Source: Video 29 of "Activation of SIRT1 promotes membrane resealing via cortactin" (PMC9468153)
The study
The authors injure the plasma membrane of cultured muscle cells with a laser, film dye entry, and test what the deacetylase SIRT1, its activator resveratrol and the actin-binding protein cortactin do in membrane resealing.

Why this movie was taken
It belongs to a set comparing vehicle and resveratrol in C2C12 mouse myoblasts given control or cortactin siRNA for 48 h. This one shows cortactin siRNA cells; from the order of the videos it should be the vehicle (DMSO) condition, though the file itself is not labelled. Green is FM 1-43, a membrane-impermeable dye in the medium, used to report entry into injured cells. Single confocal view, 100x objective. A 1 µm × 1 µm spot is irradiated at 405 nm, 15 times over about 20 s, near the middle of a concave cell edge not touching other cells. The spot is not marked in the frames shown. Images were taken every 5 s for 20 s before injury, during or just after the irradiations, then every 5 s for 4 min. No clock or scale bar.

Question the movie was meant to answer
How does FM 1-43 signal in the injured cell change over time when cortactin is reduced and no resveratrol is given?

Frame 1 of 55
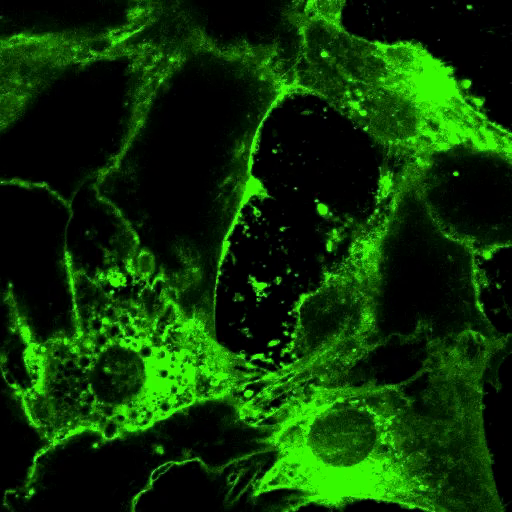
These are C2C12 myoblasts in medium containing FM 1-43, which fluoresces strongly only once it partitions into lipid. In an intact cell it marks mainly the plasma membrane and whatever has been endocytosed. A tear lets it reach internal membranes, so rising intracellular signal reports entry, and a plateau suggests resealing. In other work, calcium entering through a tear drives repair by vesicle fusion, annexins and cortical actin remodelling. Cortactin binds and stabilises Arp2/3-branched actin, and SIRT1 can deacetylate it, favouring F-actin binding. Here cortactin siRNA tests whether resealing suffers, probably with vehicle only; knockdown itself is not visible.

This is the pre-injury baseline. Several myoblasts have dark interiors bounded by thin labelled borders, so their membranes are excluding dye. Others, including a vacuole-rich cell and its neighbour, already show bright perinuclear membranes around dimmer nuclei, so dye had entered before this recording, perhaps through earlier damage or prolonged uptake. The black central space is probably cell-free, its specks being membrane remnants on the substrate. The dark myoblast beside it presents a smooth, concave free edge, a plausible target. The bright triangular patch on that edge is already present, so it cannot be a response to this injury.

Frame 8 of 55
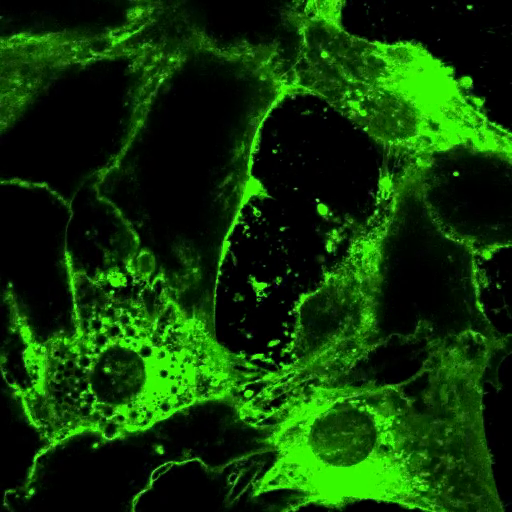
The laser has struck the dark myoblast beside the central gap, and FM 1-43 is just beginning to enter it. Through frame 5 this cell excludes dye steadily. At frame 6 the faint label in a small zone just inside its concave free edge, between the triangular patch and the upper cell, drops to about a fifth of baseline and recovers by frame 7. Such a brief, local loss is best explained by photobleaching from the 405 nm irradiation, so it marks the wound site. By frame 8, about 10 s later, label there is roughly twice its baseline. The plasma membrane is therefore probably already torn, and dye is reaching membranes right beneath it. The rest of the cell is still dark, and the triangular patch is unchanged.

The already labelled cells brighten modestly from the first frames, before the laser mark, and a bleb at the outer margin of the upper cell swells. This suggests slow dye loading in cells whose membranes were already compromised, although endocytosis could contribute. Thin strands join the upper cell to its neighbour at the edge of the gap from the first frame, probably retraction fibres or membrane tethers, and they do not visibly loosen here.

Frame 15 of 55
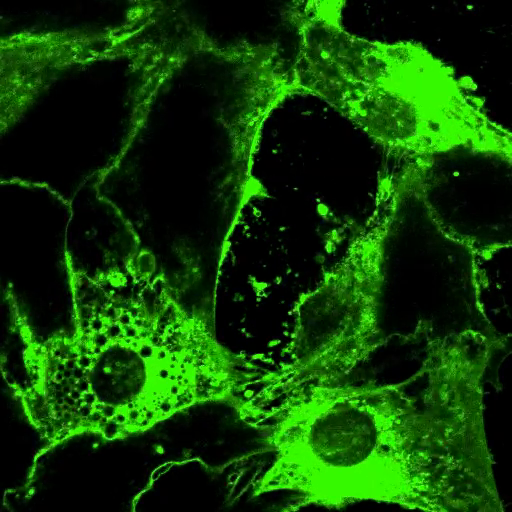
The injured myoblast loads FM 1-43 fast around the laser-marked site. The signal that began to exceed baseline at frame 8 becomes a speckled patch by frame 9, passes half of its local rise by frame 10, and is already flattening at the wound itself by frame 15, about 45 s after the laser mark. Label meanwhile spreads inward and along the edge, so a granular zone now fills the nearby cytoplasm up toward the junction with the upper cell. A thin, faint line also appears deep to this zone from about frame 12, curving around a dark interior; it is probably the near side of a nuclear envelope.

This local, progressive entry fits a tear that lets dye reach internal membranes. The texture suggests vesicles and endoplasmic reticulum, and because FM 1-43 binds these, it advances slowly from the wound; most of the cell interior is still dark. Injury-triggered endocytosis could add to the signal. The flattening at the wound need not mean closure, because membranes there may simply have reached balance with the dye while the labelled area still grows.

The edge keeps its contour, without an obvious bleb or retraction. Without control cells, this entry cannot be attributed to reduced cortactin.

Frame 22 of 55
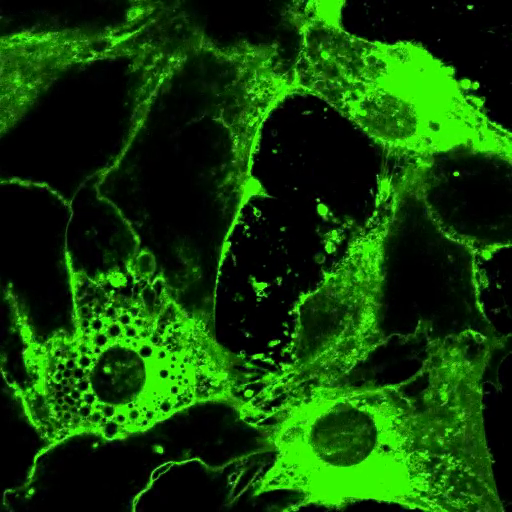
The injured myoblast is still loading FM 1-43, but the gain has moved outward from the wound. The membranes at the laser-marked site have held almost steady since about frame 17, while the cytoplasm around them keeps brightening and the label spreads toward the upper-cell junction and around the nucleus. The line already seen along the near side of the large dark oval strengthens, and from about frame 17 it extends along the top. This is probably the nuclear envelope. Because its outer membrane is continuous with the endoplasmic reticulum, dye could reach it by moving through that network or by hopping between nearby membranes. The dark interior suggests little labelled membrane inside the nucleus, not that the nucleus is sealed.

Near the junction with the upper cell, small dark round profiles now stand out in a honeycomb of labelled cytoplasm; they are probably unlabelled organelles outlined by dye, or vacuoles. Faint label reaches above the nucleus, while the side facing away from the wound stays mostly dark.

The cell's total signal is still climbing, so the steady level at the wound cannot be read as resealing. The free edge holds its shape, so the cell shows no gross collapse. Whether low cortactin prolongs entry needs the control movie.

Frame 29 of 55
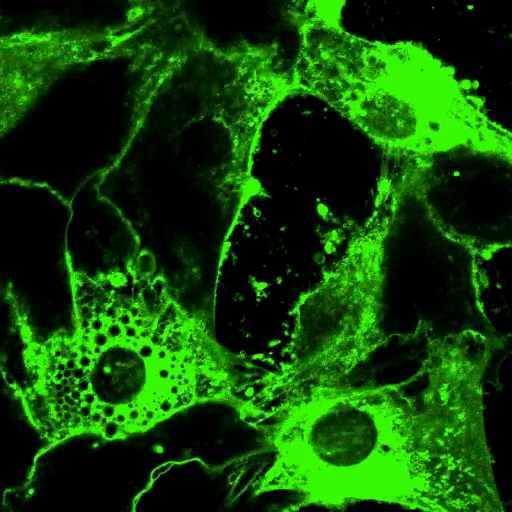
The injured myoblast's internal membranes are still gaining FM 1-43 over these roughly 35 s, nearly as fast for the cell as a whole as before, but now mostly at the margins of the labelled region. Dye marks more of the nuclear surround: the envelope line persists along the top and near side, and faint cytoplasmic label on the far side lets the nucleus stand out as a complete dark oval. Granular label also extends along the free edge to beside the triangular patch, while cytoplasm farther down remains largely dark.

The zone at the wound itself brightens little, although the cytoplasm toward the upper-cell junction still does. Dye already inside may be moving through the endoplasmic reticulum and vesicles. Yet a fixed pool that was only redistributing should dim where it started, and the wound zone does not, so continued entry through a small tear is at least as likely. Resealing remains unproven.

The small dark round profiles near the junction become sharper as the cytoplasm around them brightens. They could be swelling vacuoles or existing unlabelled organelles outlined by dye. The free edge stays smooth, without visible blebbing or retraction.

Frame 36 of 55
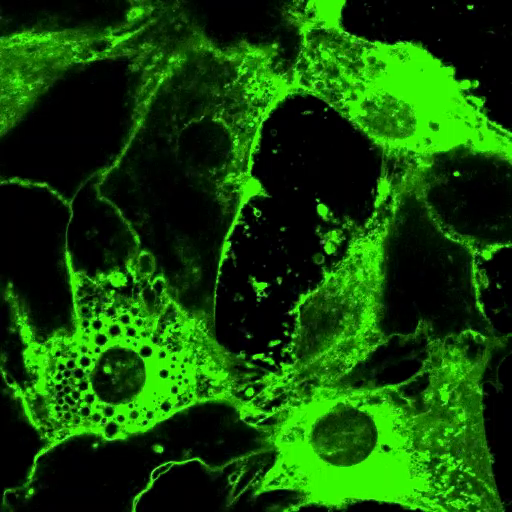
The injured myoblast keeps gaining internal FM 1-43 signal, more slowly than before, and the gain is now mostly far from the wound. Label on the far side of the nucleus roughly doubles, though it is still faint, granular membranes above the nucleus brighten, and short streaks strengthen just inside the triangular patch. Part of the crisper detail from frame 31 comes from the file's compression, but the rise continues on both sides of it. Cytoplasm well down the free edge stays largely dark.

The wound zone holds its level while more distant membranes fill. That fits dye moving outward through the endoplasmic reticulum and vesicles with some continuing supply, because a closed pool should dim near the wound as it spreads. Reduced entry through a narrowing tear would fit, as would a small persistent leak, so this is a slowing rather than a plateau.

The dark round profiles near the upper-cell junction persist without clear enlargement, which favours unlabelled organelles outlined by dye over progressive swelling. The free edge keeps its contour, with no large bleb or retraction. The already labelled cells brighten too, but neighbours with dark interiors barely change, so general uptake by intact cells cannot explain the injured cell's rise.

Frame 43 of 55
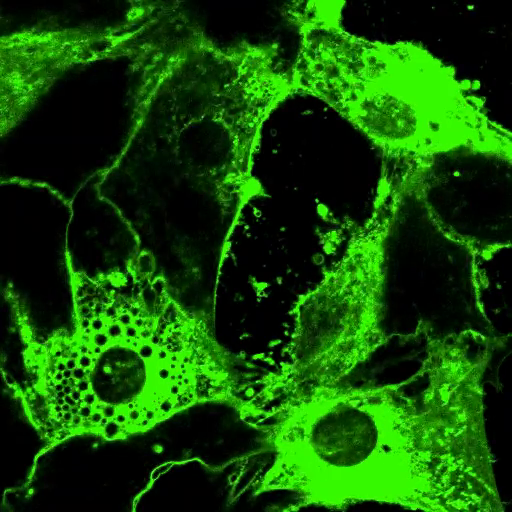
The injured myoblast is still accumulating FM 1-43 over these roughly 35 s, at about the same overall rate as in the interval before, so the cell has not reached a plateau. The granular membranes at the wound do hold steady, which makes the change easy to miss. The gain lies farther away: granular and thread-like label beyond the nucleus brightens by more than half, the patchy nuclear envelope and the streaks inside the triangular patch strengthen, and faint label begins to reach the cytoplasm around a second dark oval. Cytoplasm farther along the edge remains mostly dark.

A steady wound zone beside filling distant membranes fits local balance between dye and membranes near the tear. It does not by itself show closure. Dye spreading through the endoplasmic reticulum probably carries the front, and the lack of dimming near the wound suggests that some dye is still being supplied, by a small leak, by endocytosis or from labelled membranes outside the focal plane. The smooth free edge again shows no bleb or retraction.

The already labelled cells, including the one across the gap, also keep brightening, with no sign of a second injury. Dye loading in the injured cell remains modest beside theirs, but whether reduced cortactin delayed or weakened repair needs the control movie.

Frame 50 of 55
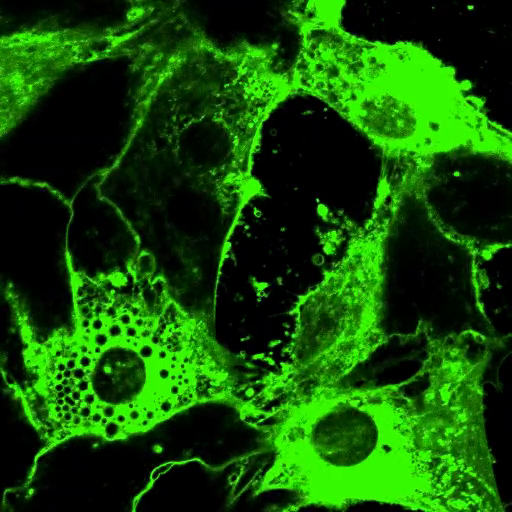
The injured myoblast continues to gain FM 1-43 at a nearly unchanged overall rate, and the front has moved to the part of the cell farthest from the wound. Over these roughly 35 s, fine thread-like and punctate label becomes clearer on the far side of its nucleus. This is probably endoplasmic reticulum, perhaps with mitochondria and vesicles. Faint label around the second dark oval makes it stand out better. It is possibly another nucleus, though the cell boundary there is not clear enough to call the cell binucleate.

The granular zone behind the free edge brightens little, so the late change is mainly distal. Movement of dye between membranes explains where the signal appears. It does not easily explain why the total still rises without loss near the wound, so a small persistent leak or endocytic uptake remains likely enough to keep. The free edge stays smooth, and much of the cytoplasm farther along it remains dim. The late gain is slower than the early one, but complete resealing and any delay from low cortactin remain unproven.

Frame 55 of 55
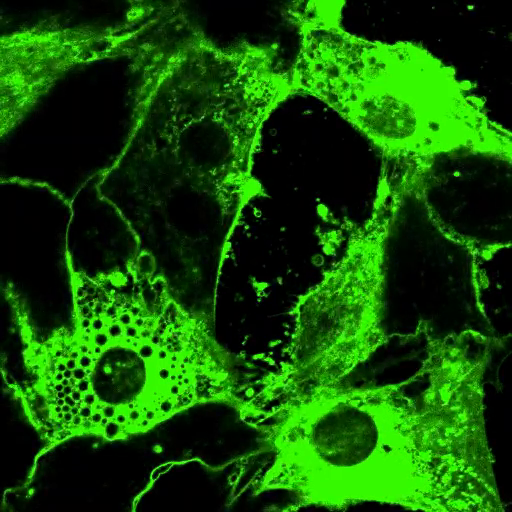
The injured myoblast ends the recording with its wound-side membranes steady but its distant membranes still filling with FM 1-43. Over these last 25 s or so the granular zone behind the free edge does not brighten, and the nuclear envelope line holds. Label beyond the first nucleus and around the second dark oval still increases, and the cell's overall gain falls to its slowest yet without stopping. No membrane is visible between the two ovals, so the second is probably another nucleus of the same cell, though a neighbour above or below the focal plane is not excluded.

Across the whole movie, label near the wound rose fast and levelled off within about a minute of the laser mark. Label then crept outward for the remaining three minutes, while the cell kept its shape and its edge stayed in place. A tear that narrowed, with dye inside spreading between membranes, could do this. So could a small lasting leak, and the wound zone's failure to dim while the rest filled argues against a fixed pool of dye simply spreading in this plane. In other work a plateau in dye signal after injury is taken as successful repair and an unabated rise as failure [PMC7432481]. This cell slowed but reached no clear plateau, so neither verdict is secure. Whether low cortactin slowed repair needs the control siRNA cells.

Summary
These C2C12 myoblasts sit in FM 1-43, which fluoresces when it enters lipid, so an intact membrane keeps the cell interior dark. The myoblast beside the central gap excluded dye through frame 5. At frame 6 a small zone inside its concave free edge lost its faint label for one frame, probably photobleaching by the laser, which marks the wound. By frame 8, about 10 s later at 5 s per frame, dye exceeded baseline there, and by frame 15 (about 45 s) granular label filled the cytoplasm behind the edge. Label at the wound levelled off by about frame 17. It then spread outward, outlining the near side of a nucleus by frames 12–15 and the whole of it by frame 29, probably through endoplasmic reticulum and nearby membranes, and reached the far side of the cell and a second dark oval by the end. The cell never visibly blebbed or collapsed. In other work, calcium-triggered vesicle fusion, annexins and cortical actin close such tears; none of these is labelled here. Several cells already loaded at the start also brightened throughout.

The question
FM 1-43 signal at the wound rose steeply between frames 8 and 15 and was flat from about frame 17, within a minute of injury. The cell as a whole behaved differently. In this plane its mean signal had made about a quarter of its final gain by frame 15, about 55% by frame 29 and about 80% by frame 43. The rate fell by more than half from the first interval after injury to the last, but the rise never stopped. The movie therefore answers the time course for one cell: fast local entry, then a slowing rise that moves to distant membranes, with no whole-cell plateau in four minutes. A plateau is the usual sign of repair [PMC7432481], so resealing is not shown. Dye spreading from a fixed pool should have dimmed the wound zone, which did not happen, so a small leak or other continuing supply is plausible, although membranes outside the focal plane could also feed the spread. Neighbours with dark interiors changed far less, so general uptake does not explain the rise. The presumed control siRNA vehicle movie (Video 27) also shows wound-side dye still rising late, so continued rise is not obviously due to cortactin loss. One cell each, in different geometry and without proof of knockdown, cannot settle that. The vehicle condition is inferred.

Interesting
First, sharp, round unlabelled compartments are present in the vacuole-rich cell from the first frame, and become clear near the injured cell's junction by frame 22 and in the upper cell by frame 29. They could be swelling vacuoles, or existing vacuoles or lipid droplets outlined by dye. I am confident of the contrast change; in the vacuole-rich cell about half of those measured kept their size and the rest seemed modestly larger, which brighter surroundings could mimic. Lipid-droplet and lysosome markers, with volume imaging, would test this.

Second, the injured cell probably has two nuclei, and the first nucleus, nearer the early entry zone, gains clear envelope label while the second is only faintly outlined minutes later. This could mean slow transport through endoplasmic reticulum. Confidence is moderate to low. An ER marker, a nuclear dye and z-stacks would test it.

Third, the bright patch on the free edge predates injury and stays at the same level, but label just inside it about doubles, starting after the wound zone has filled. Because the front arrives there from the direction of the wound, spread into membrane-rich cytoplasm is more likely than a second entry point. Confidence is moderate. Actin and annexin reporters, and sham-irradiated cells, would help.

